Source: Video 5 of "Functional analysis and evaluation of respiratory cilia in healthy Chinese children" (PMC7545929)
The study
The authors brush the inferior nasal turbinate of healthy Chinese children and adult volunteers in Hong Kong, without anaesthetic, and use high speed video and electron microscopy to set reference ranges for ciliary beat frequency, beat pattern and ultrastructure, as an aid to diagnosing primary ciliary dyskinesia.

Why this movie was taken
Ciliated edges were recorded in three profiles (side, from above, and towards the observer); this is the example of the towards-the-observer profile, from one subject whose age is not given. It shows a living, unlabelled strip of ciliated nasal epithelium in medium in a slide chamber at 37 °C, through a ×100 interference contrast lens; there is no fluorescence, so grey levels are only optical contrast. Single panel with black side borders. Strips chosen for study were about 50 µm long and free of mucus. The camera recorded 500 frames per second; the file's playback rate is not stated, and no clock or scale bar is visible.

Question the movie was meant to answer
How do the cilia along this epithelial edge move when viewed in this profile, and what is their beat pattern?

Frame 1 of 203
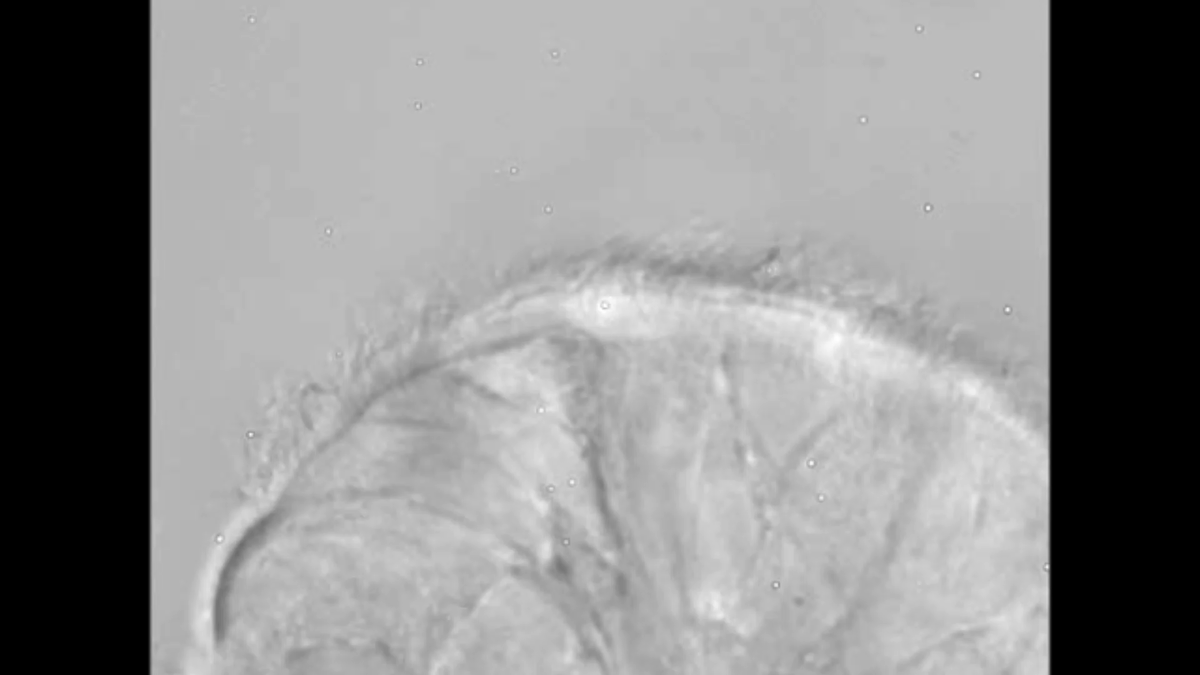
This is a living strip of human nasal epithelium, whose multiciliated cells normally propel mucus and trapped particles toward the throat. From other work, each such cell carries roughly 200 cilia about 6–7 µm long, anchored by basal bodies in the apical cytoplasm. Inside each cilium, ATP-driven dynein arms slide the nine outer microtubule doublets against one another, and structural links turn that sliding into bending: a fast, extended power stroke, then a recovery stroke with the shaft bent closer to the surface. Neighbours beat slightly out of phase, giving metachronal waves.

Here tall cells fan toward a domed apical surface, their lateral borders showing as converging lines. Cilia fringe most of that surface, but the far left flank looks bare, perhaps non-ciliated cells or cilia lost in brushing. On the left shoulder the cilia are separable, and one shaft, or a small group, is curved into a hook; over the crown they overlap in a denser mat. Such mixed postures would fit cilia caught at different beat phases, but one still frame cannot prove beating. Because this profile has the stroke directed largely toward the observer, the movie should test whether cilia across the edge all move, stay in a common plane and keep coordinated.

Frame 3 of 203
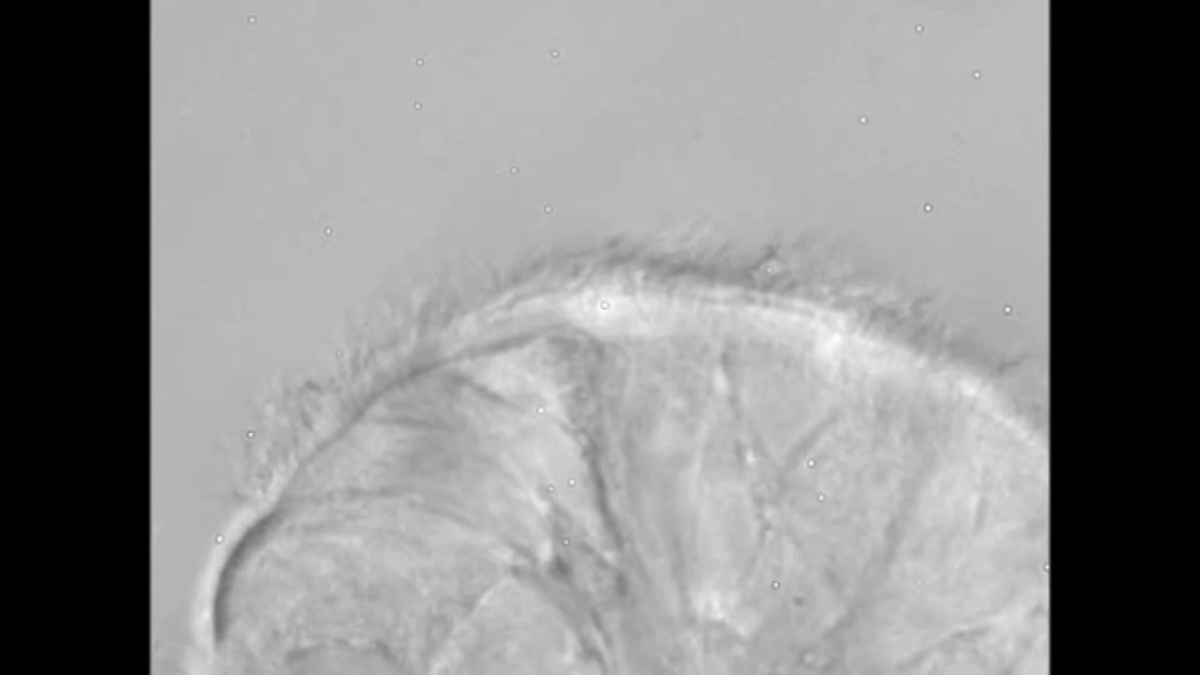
The cilia are moving while the cells that carry them stay still, so the axonemes are active rather than being dragged by drift of the strip. On the left shoulder, the hooked shaft or group has lost its open loop and its tip is now a short, dark, angled piece. At the right flank, a thin shaft now reaches out beyond its neighbours, and the dark tuft right of the crown has changed shape. The apical border and lateral cell borders have not moved.

Dynein-driven sliding is probably changing the bend in these shafts, though in this profile a cilium swinging through the focal plane would also seem to change shape or appear. The change comes almost entirely in the last step. If each frame is one 2 ms exposure, this interval is only a few percent of a beat at the 10 Hz or so typical of nasal cilia, so stroke direction, frequency and coordination cannot be judged yet.

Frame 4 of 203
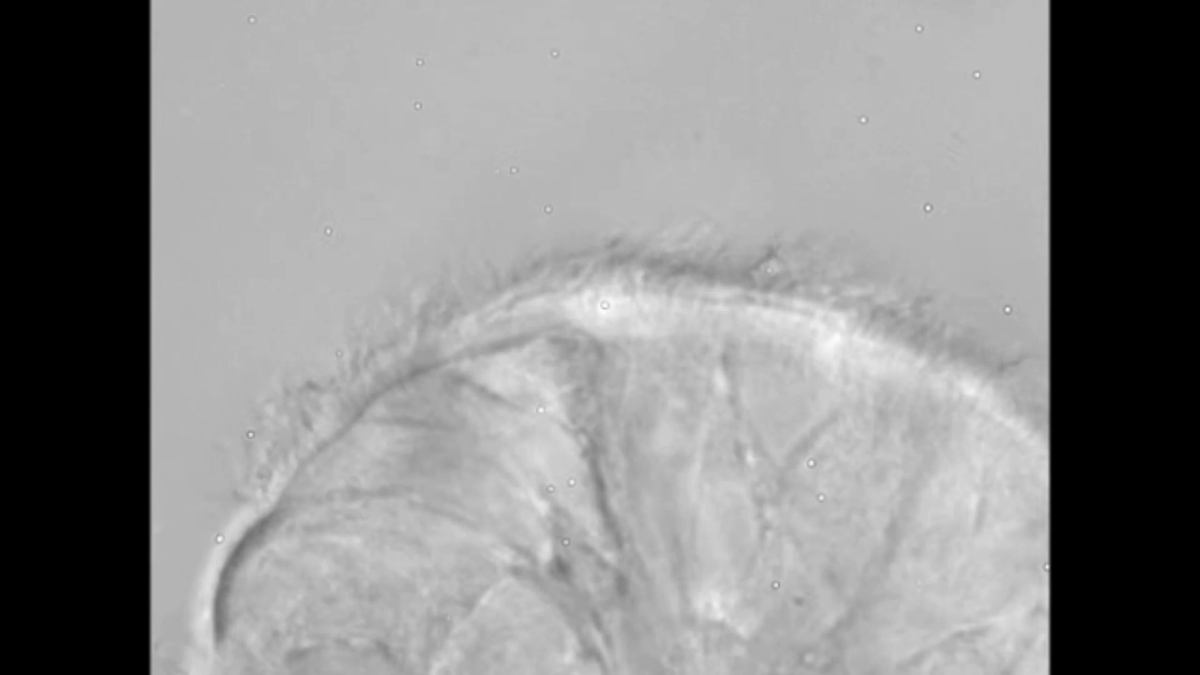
The cilia show no clear change over this interval. The angled piece on the left shoulder, the dark tuft right of the crown and the thin shaft reaching out at the right flank all hold the posture they had one frame earlier, and the apical border and cells beneath are also still.

This pause probably does not mean that dynein stopped working. The whole fringe seems held at once, whereas cilia pausing between strokes would be expected to do so at slightly different moments along the edge. A near-repeated frame in the exported video is the simpler explanation, and a step only 2 ms long could also hide slow bending. The uneven steps so far weaken the earlier working assumption that each frame is one 2 ms exposure, so beat timing should not be read from frame counts here.

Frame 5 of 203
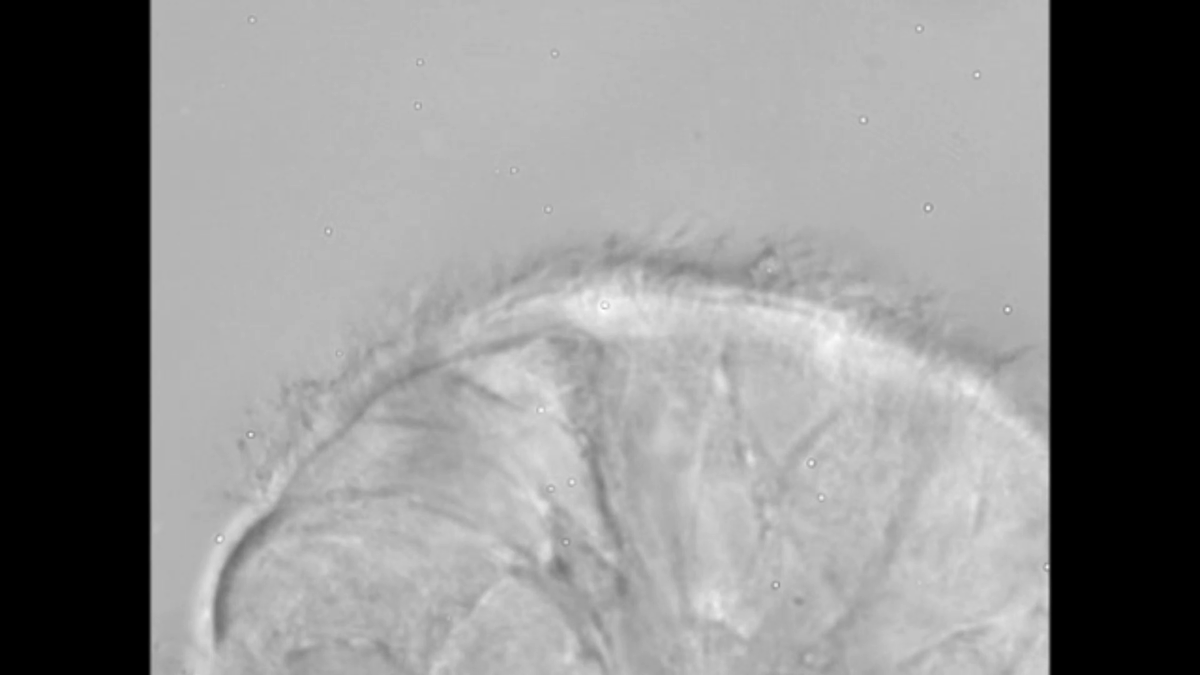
The cilia are moving again along the whole fringe, from the left shoulder to the right flank, while the apical border and the cells beneath stay fixed. That the whole edge resumes at once supports reading the previous stillness as a near-repeated frame rather than a pause in dynein activity.

The cilia do not all change in the same way. On the left shoulder, the dark angled piece has broken into a more ragged row of tips reaching slightly farther outward, and the pale, fine shafts upslope have blurred together. Over the crown, by contrast, slanted shafts now stand out more separately, and the thin shaft at the right flank is darker and more sharply defined.

Neighbouring groups are probably at different beat phases, carrying some shafts into focus as others leave it, as expected when much of the stroke runs toward the observer. Differences in focal depth along the dome could add to this, so a metachronal wave is not yet shown.

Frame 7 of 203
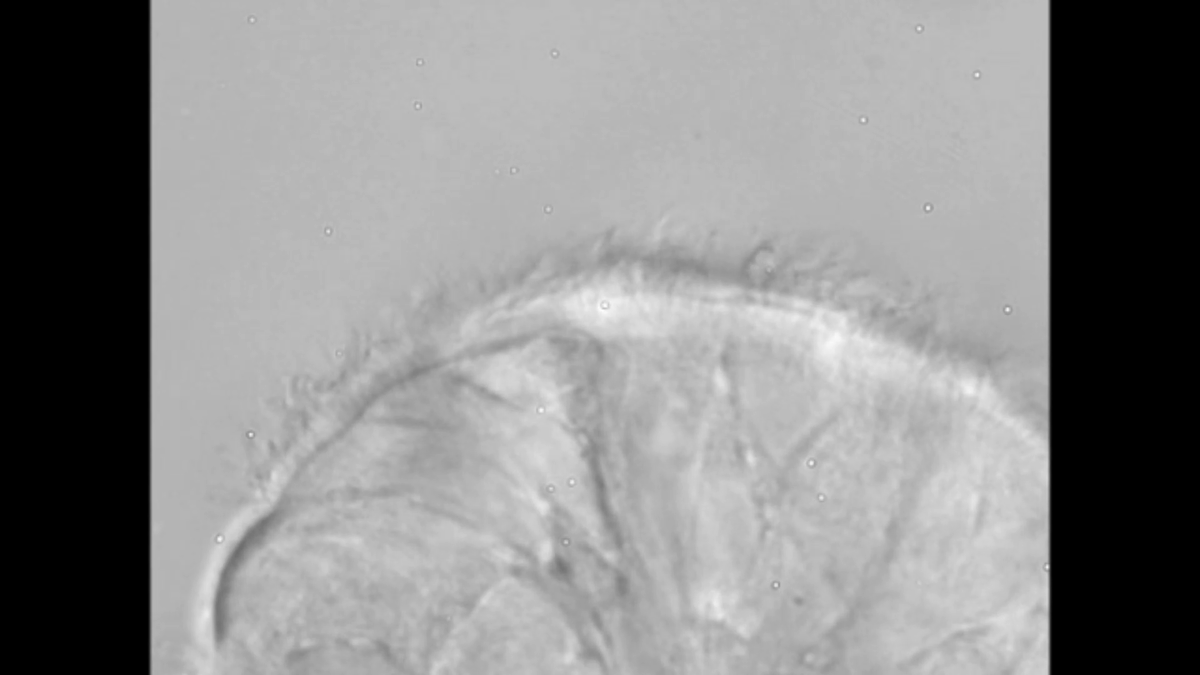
The cilia keep cycling through bent and extended postures along the whole fringe. At the right flank, the thin shaft that had reached past its neighbours has retracted from view, leaving only a faint short stub near the surface. Right of the crown, the compact dark tuft has opened into a clear hook, and curved tips are again distinct on the left shoulder. The slanted shafts over the crown have partly faded, while the apical border stays fixed.

The flank cilium has probably either bent toward the surface for recovery or swung out of focus along the observer's line of sight; this profile cannot separate the two. Its brief appearance does argue against stuck debris.

The cilia moved in both of the last two steps, so activity runs on without a shared pause. The earlier still steps are therefore best read as isolated repeated images, and the dyneins as working continuously between them.

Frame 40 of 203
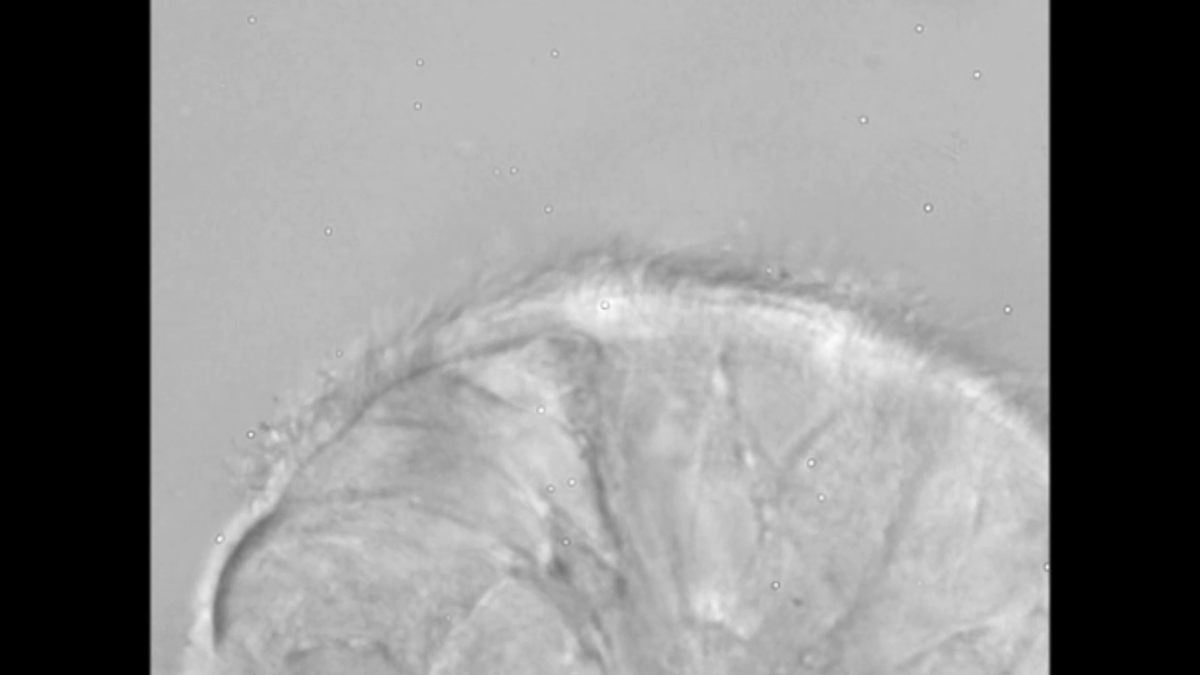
The cilia have gone through roughly one beat since the previous view rather than many. Over the crown, the shafts rose into a tall fringe, their tips swept along the edge toward the left shoulder, and they then sank; now they lie as low, slanted shafts pointing away from that shoulder. The tall sweep one way and low return posture are what a power and a recovery stroke would look like if the beat plane lay obliquely to the observer, but the stroke assignment is a guess.

The apical border and lateral cell borders sit almost where they were, and no followed stretch of fringe looks stuck. The hook right of the crown has gone, leaving a small dark tip. The far left flank is still bare, yet beating cilia came into view on its far side around frames 12 to 28, so the bare stretch lies between two active ones.

On the left shoulder, a dark tip reached outward and was lost again within a few frames, while the crown changed much less. That fits local differences in phase, though not yet a travelling wave. The compact dots left on the lower shoulder are probably shafts seen nearly end-on, as expected for a stroke toward the observer.

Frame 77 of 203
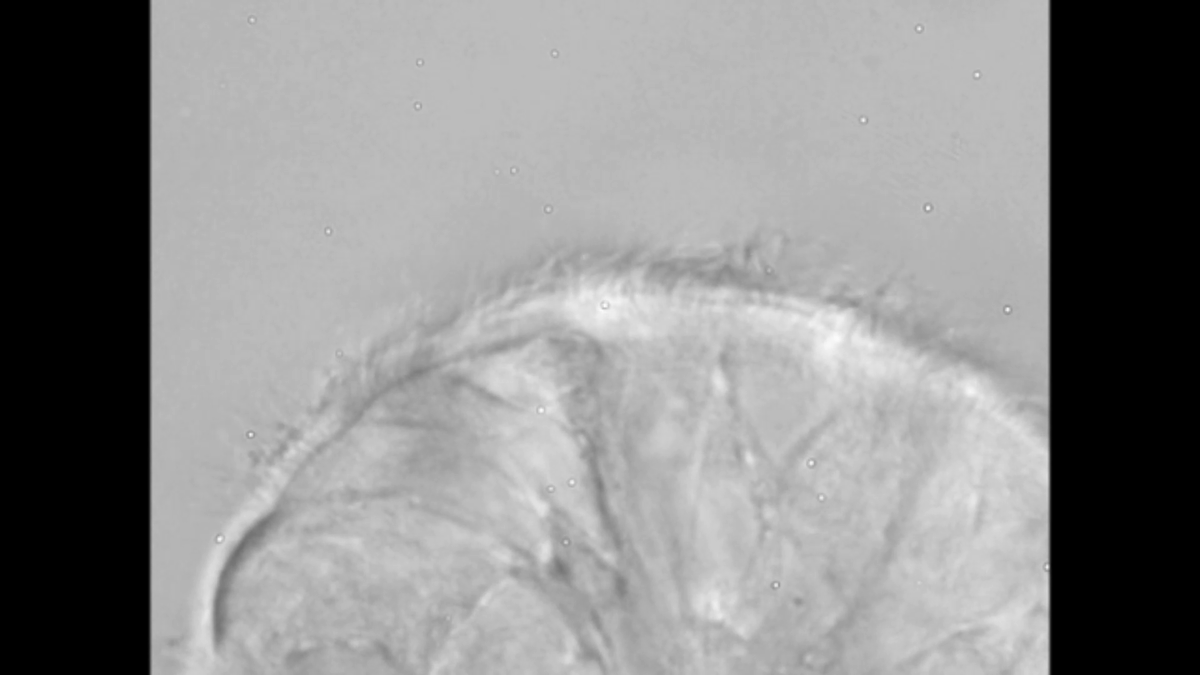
The epithelium has completed about one more beat with no visible loss of activity. The crown cilia rose again, swept toward the left shoulder as an extended fringe, and now lie low once more. Their raised phases are about 33 distinct images apart, and cilia beyond the bare flank repeat at about 36. If distinct images are consecutive 2 ms exposures, that is a beat of roughly 66–72 ms, or 14–15 Hz. The cell borders and bare left flank match their earlier state.

Just before this frame, cilia on the upper part of the left shoulder rose into a pale, blurred loop, sharpened into thin pointed shafts, then dropped to a low slanted mat. As they dropped, lower-shoulder cilia went from outstretched shafts to compact dark dots, while branched tips right of the crown stayed extended. This strengthens the case for local phase differences, although I cannot follow a wave travelling from group to group.

The blur-to-sharp change probably reflects cilia crossing the focal plane as they swing toward or away from the observer, so apparent height is a poor guide to beat amplitude.

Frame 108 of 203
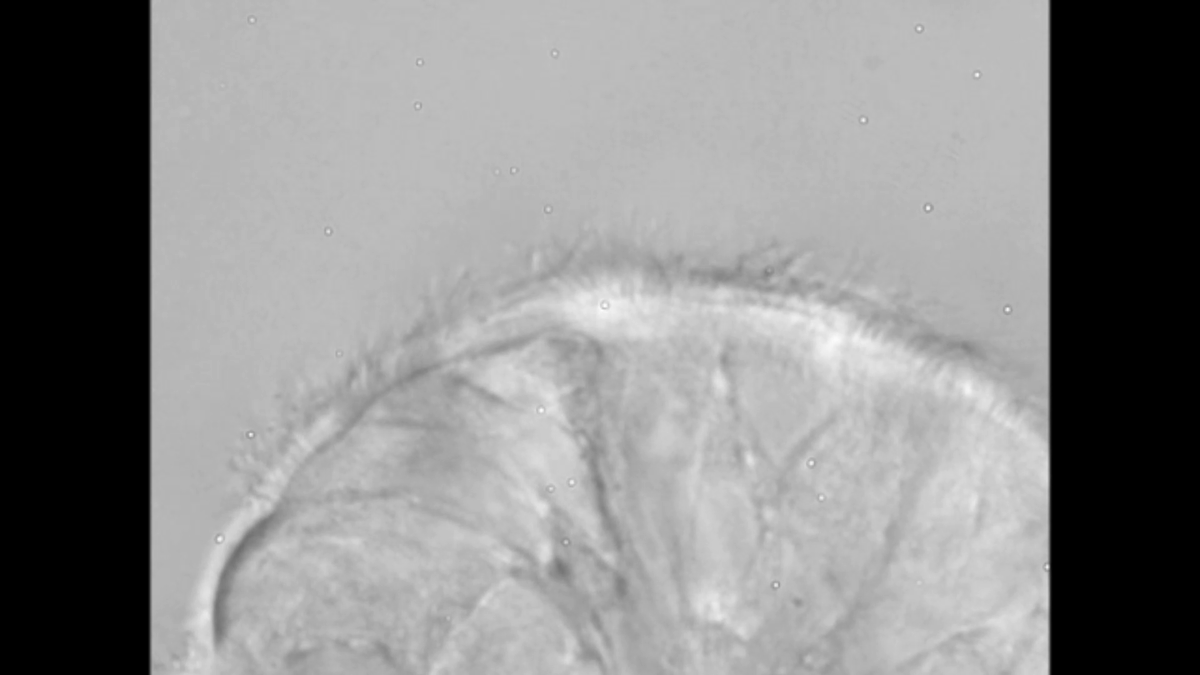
The cilia keep beating with the tissue state unchanged, and this interval spans only about three-quarters of a beat. The crown cilia rose, stood tallest about two-thirds of the way through, swept toward the left shoulder for the third time, and are now sinking. The repeat of this sweep in the same direction suggests a fixed, asymmetric stroke rather than random waving. The apical border, cell borders and bare left flank are as before, and no stretch of the fringe has fallen still.

Over the last few frames, pale upright shafts on the mid-shoulder spread and faded into a low, ragged fringe, then stood up again. As they sank, upper-shoulder cilia arched out as long curved shafts, then sharpened into thin points, while dark dots at the crown's near edge gave way to a pale upright shaft. This is the clearest phase offset yet between neighbouring groups, and its order hints at activity passing up toward the crown. It is only a hint, because focus changes could mimic a metachronal wave.

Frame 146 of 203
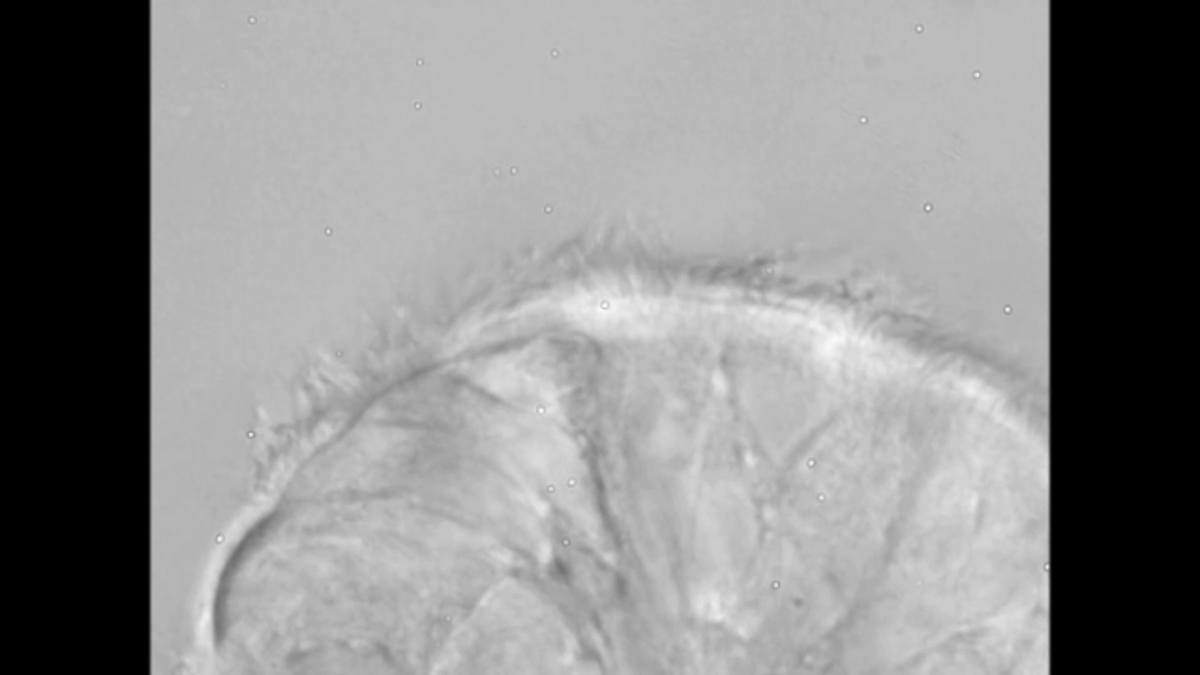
The epithelium is still beating, with nearly one more beat since the previous view. The crown cilia first lay low, then rose, and for about half the beat stood extended while their tips swept toward the left shoulder; that sweep is now ending. During the low phase, the bases and lower shafts moved the opposite way, as a recovery stroke close to the surface would. This back-and-forth along the edge shows that the crown's beat is not directed purely at the observer. The converging cell borders and bare left flank are as before.

The mid-shoulder cilia now stand as long, pale shafts well clear of the surface, where the previous view showed a lower, ragged fringe. Over the last few frames they only changed tilt and sharpness and never fell to a mat. Meanwhile an upright shaft higher on the shoulder blurred away, lower-shoulder tips darkened into dots and hooks before paling, and the crown's dark points gave way to paler upright shafts.

Local phase differences thus persist, but the upward order I suspected earlier is not repeated, which weakens that hint of a travelling wave. The brief hold in extension spans only about a tenth of a beat, so it does not show that the cilia stiffened.

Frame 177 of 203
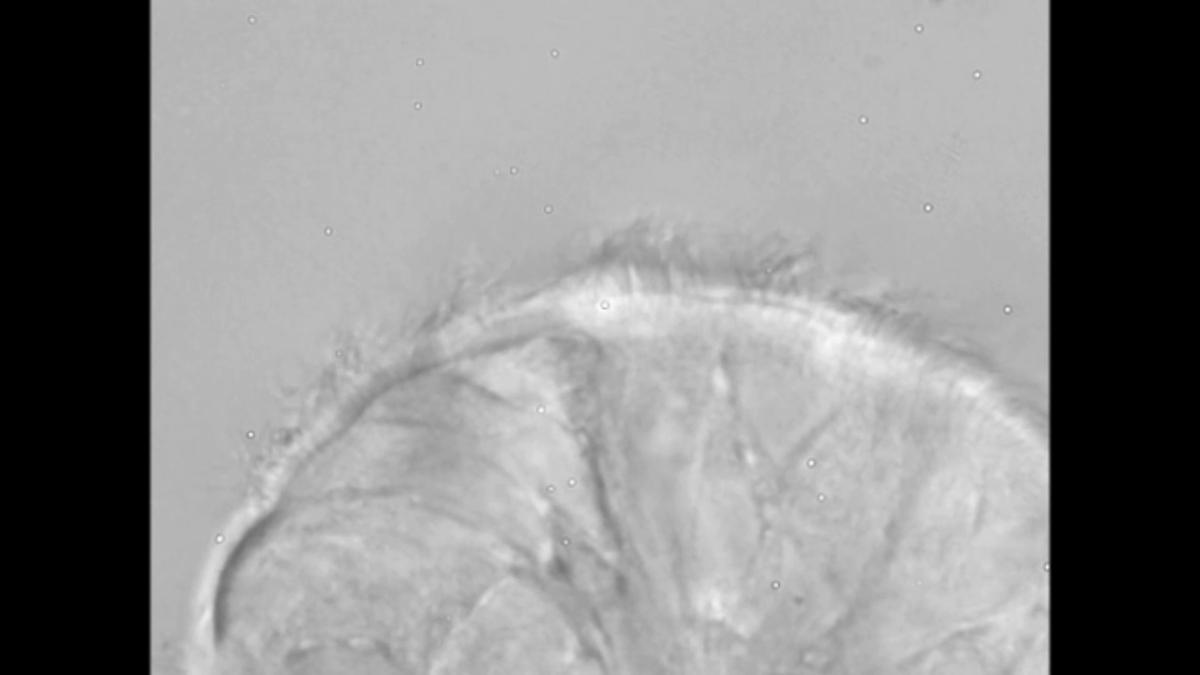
The epithelium is still beating, and in this interval of about three-quarters of a beat the crown cilia sank, lay as a low dark mat, and rose again into the tall fringe seen now. The whole strip also rocked slightly and came back, by a distance of only a few percent of the height of the extended fringe. The beating cilia could have pushed their own cells, but flow or stage movement could do the same. The cells kept their shape, and the bare left flank matches the previous view.

Over the last few frames, the mid-shoulder cilia stayed as slanted, extended shafts with only small changes, then lost their straight outline and became a paler fringe with curled tips. As they curled, shafts on the upper shoulder spread into longer, wavy tips, and the crown's dense, dark mat loosened while separate slanted tips stood out to its right. Dark dots persisted on the lower shoulder, probably shafts seen nearly end-on.

This hold-then-curl sequence supports the idea that extension includes a slow part of the beat. The curling could be the start of recovery, but motion through the focal plane could look similar. Neighbouring groups remain out of phase, still without a traceable wave.

